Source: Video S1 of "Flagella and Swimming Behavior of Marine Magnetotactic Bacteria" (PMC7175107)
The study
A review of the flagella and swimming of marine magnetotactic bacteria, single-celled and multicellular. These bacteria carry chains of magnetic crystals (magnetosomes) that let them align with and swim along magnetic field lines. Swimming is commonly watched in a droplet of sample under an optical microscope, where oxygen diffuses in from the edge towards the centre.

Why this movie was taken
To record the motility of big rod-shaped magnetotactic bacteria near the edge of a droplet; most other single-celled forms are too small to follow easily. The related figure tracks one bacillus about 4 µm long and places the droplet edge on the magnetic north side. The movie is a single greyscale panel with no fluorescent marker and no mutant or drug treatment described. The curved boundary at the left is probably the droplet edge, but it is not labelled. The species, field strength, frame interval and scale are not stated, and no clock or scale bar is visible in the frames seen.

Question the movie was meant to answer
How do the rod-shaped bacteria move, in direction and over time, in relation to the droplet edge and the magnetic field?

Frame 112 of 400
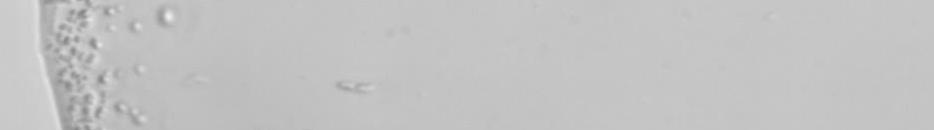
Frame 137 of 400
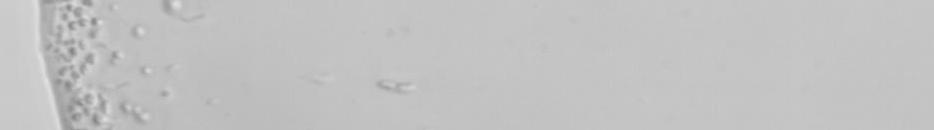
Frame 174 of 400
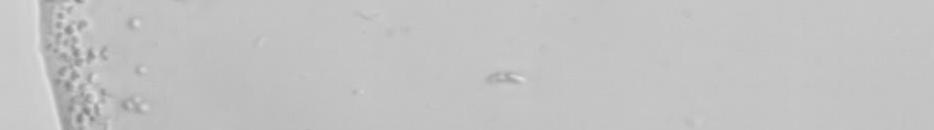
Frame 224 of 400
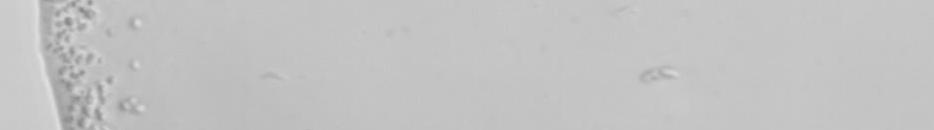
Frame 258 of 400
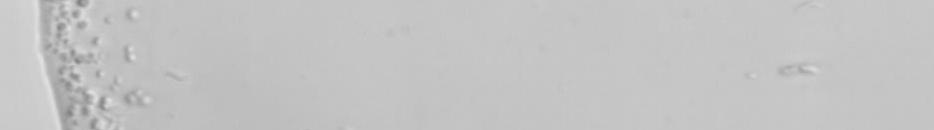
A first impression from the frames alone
One slender cell may reverse at nearly even intervals, suggesting an internal timer. Frames: joining the follower, the later inbound cell and the cell that reverses near the crowd gives one continuous candidate track. It leaves the fringe near frame 100, turns back beside the big rod near 176, turns out near 253 and turns in near 341. The legs last roughly 76, 77 and 88 frames, and inward and outward cruising speeds are close, about 0.14 big-rod lengths per frame. The two outer turns lie at clearly different distances, about 9 and 12 big-rod lengths beyond the inner turn. Inference: timing looks more constant than place, which fits an adaptation clock better than a fixed oxygen threshold. Counter-evidence: another slender cell leaves the fringe around frame 20 and runs outward past frame 126 without turning, so any timer is not shared by all cells. The first outer turn is hidden by overlap with the rod, and three legs could be even by chance.

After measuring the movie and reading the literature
Shuttling bacterium shows no evidence of a timer
A thin bacterium swims out from the crowd at a droplet's edge and back again, but with only two complete trips, whose lengths and times rise together at nearly constant speed, the movie gives no real evidence for an internal clock.

The decisive test cannot be run here: many reversals of many cells of one type, with and without an oxygen gradient. The paper has one movie, and this cell gives two complete trips. What follows concerns that one cell.

The shuttling is real. A kymograph and linked tracks follow a small bent rod without a break from frame 182 to the end. It swims in, pauses about eight frames near the crowd, swims out, pauses again in open liquid, and heads in once more, at 5.1 to 5.5 pixels per frame.

The earlier part rests on a join. A blurred thin cell leaves the fringe near frame 99, catches the big rod and is hidden against it at about frames 171-177; a sharper thin cell then comes out inward. Nothing of its size is seen leaving on the far side, where pasted images of it were found 90 of 90 times, and both tracks point to one turn near frame 177. The same cell is likely, but the change in sharpness speaks against it and wobble could not settle it.

The clock is where the claim weakens. Of four legs, two are complete: the first has a hidden start in the crowd and the last is cut off. The first two legs cover the same water at the same speed, so they must take about equal time. The inward leg ends beside the crowd, where a boundary or oxygen could decide the turn. The later outward run is 1.22 times as far and 1.17 times as long as the earlier one. Time is thus very slightly steadier than place, and such evenness is uncommon by chance, but constant speed ties the two together. The first outer turn also happens on top of the rod, and the source paper notes that some magnetotactic bacteria back away from particles. The second has no neighbour.

Other cells do not share the interval: of four other long outward runs from the fringe, two last at least 111 and 122 frames without turning and two end after about 142 and 251. They may be other species, so this limits only a general timer.

The source paper describes such excursions and plots one, probably of the big rod. Edge shuttling in multicellular magnetotactic bacteria has been tracked and modelled as stochastic switching with an oxygen threshold, and run-pause-reverse swimming is measured in Magnetospirillum. I judge this ordinary shuttling, about 80%; a timer, about 5%. What triggers each turn is untested.

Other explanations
1. Internal timer or adaptation clock (about 5%). For: ~75 and ~89-90 frames in 2 of 2 complete legs; time ratio 1.17 against distance ratio 1.22. Against: only 2 complete legs, one ending beside the crowd; similar-looking track 15 has no turn in 122 frames.

2. Contact with the big rod caused the first outer turn (about 40% as a contributor to 1 of 3 turns; compatible with the main reading, so percentages do not sum to 100). For: the turn happens while superposed on the rod at the same height; the source says MO-1 and magnetoglobules move backward on meeting particles. Against: depth unresolved; the second outer turn has no neighbour in view; another small cell passed along the rod without immediate reversal and turned clear of it.

3. Fixed place or oxygen threshold alone (about 10%). For: the inner turn lies beside the fringe. Against: outer turns of this cell at ~498-518 and ~605 px; other outer turns at ~485, ~740, ~755 and ~895 px. Different species or a drifting gradient could explain the spread.

4. Two different cells joined at the overlap (about 12%). For: about 7 hidden frames and a changed look. Against: no follower-sized departure ahead with a 90 of 90 positive control, matching speeds, and one consistent turning time. Loss out of focus is not excluded.

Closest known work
Nearest: PMC11480751 (opened at passages). Multicellular magnetotactic prokaryotes near an air-water interface jump away, pause and return; jump distances and waiting times are given as distributions and modelled by stochastic switching with an oxygen threshold; an anoxic droplet in oil abolished the jumps. Same: jump, turnaround, return at an edge. Differs: colonies, unequal out and back speeds, many individuals. Left as new: only that 1 thin unicellular swimmer does this at near-equal speeds, which is a minor detail.

PMC4077765 (opened at passages): M. gryphiswaldense runs and reverses about an oxygen band with short halts (0.12 s) and ~167 degree turns, modelled with two switching rates. Differs: cultured spirillum, capillary.

PMC7175107 (source, opened): same behaviour class in big rods.

PMC12442639, PMC13154873 and PMC12173485 were seen only in search results, not opened.

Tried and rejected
Wobble frequency as an identity marker: weak and inconsistent between legs of the same cell. Chance-of-evenness test: computed but not usable as strong evidence. Spread of outward times against distances over 4 excursions gave CV 0.57 against 0.32; not used, because it mixes cell types and speeds. Duplicate or spliced frames: none. First brightened view was saturated and replaced by a check. First wobble script failed, rerun in a check. Eight searches gave no title or opening reporting a fixed reversal interval in magnetotactic bacteria; absence there is weak evidence.

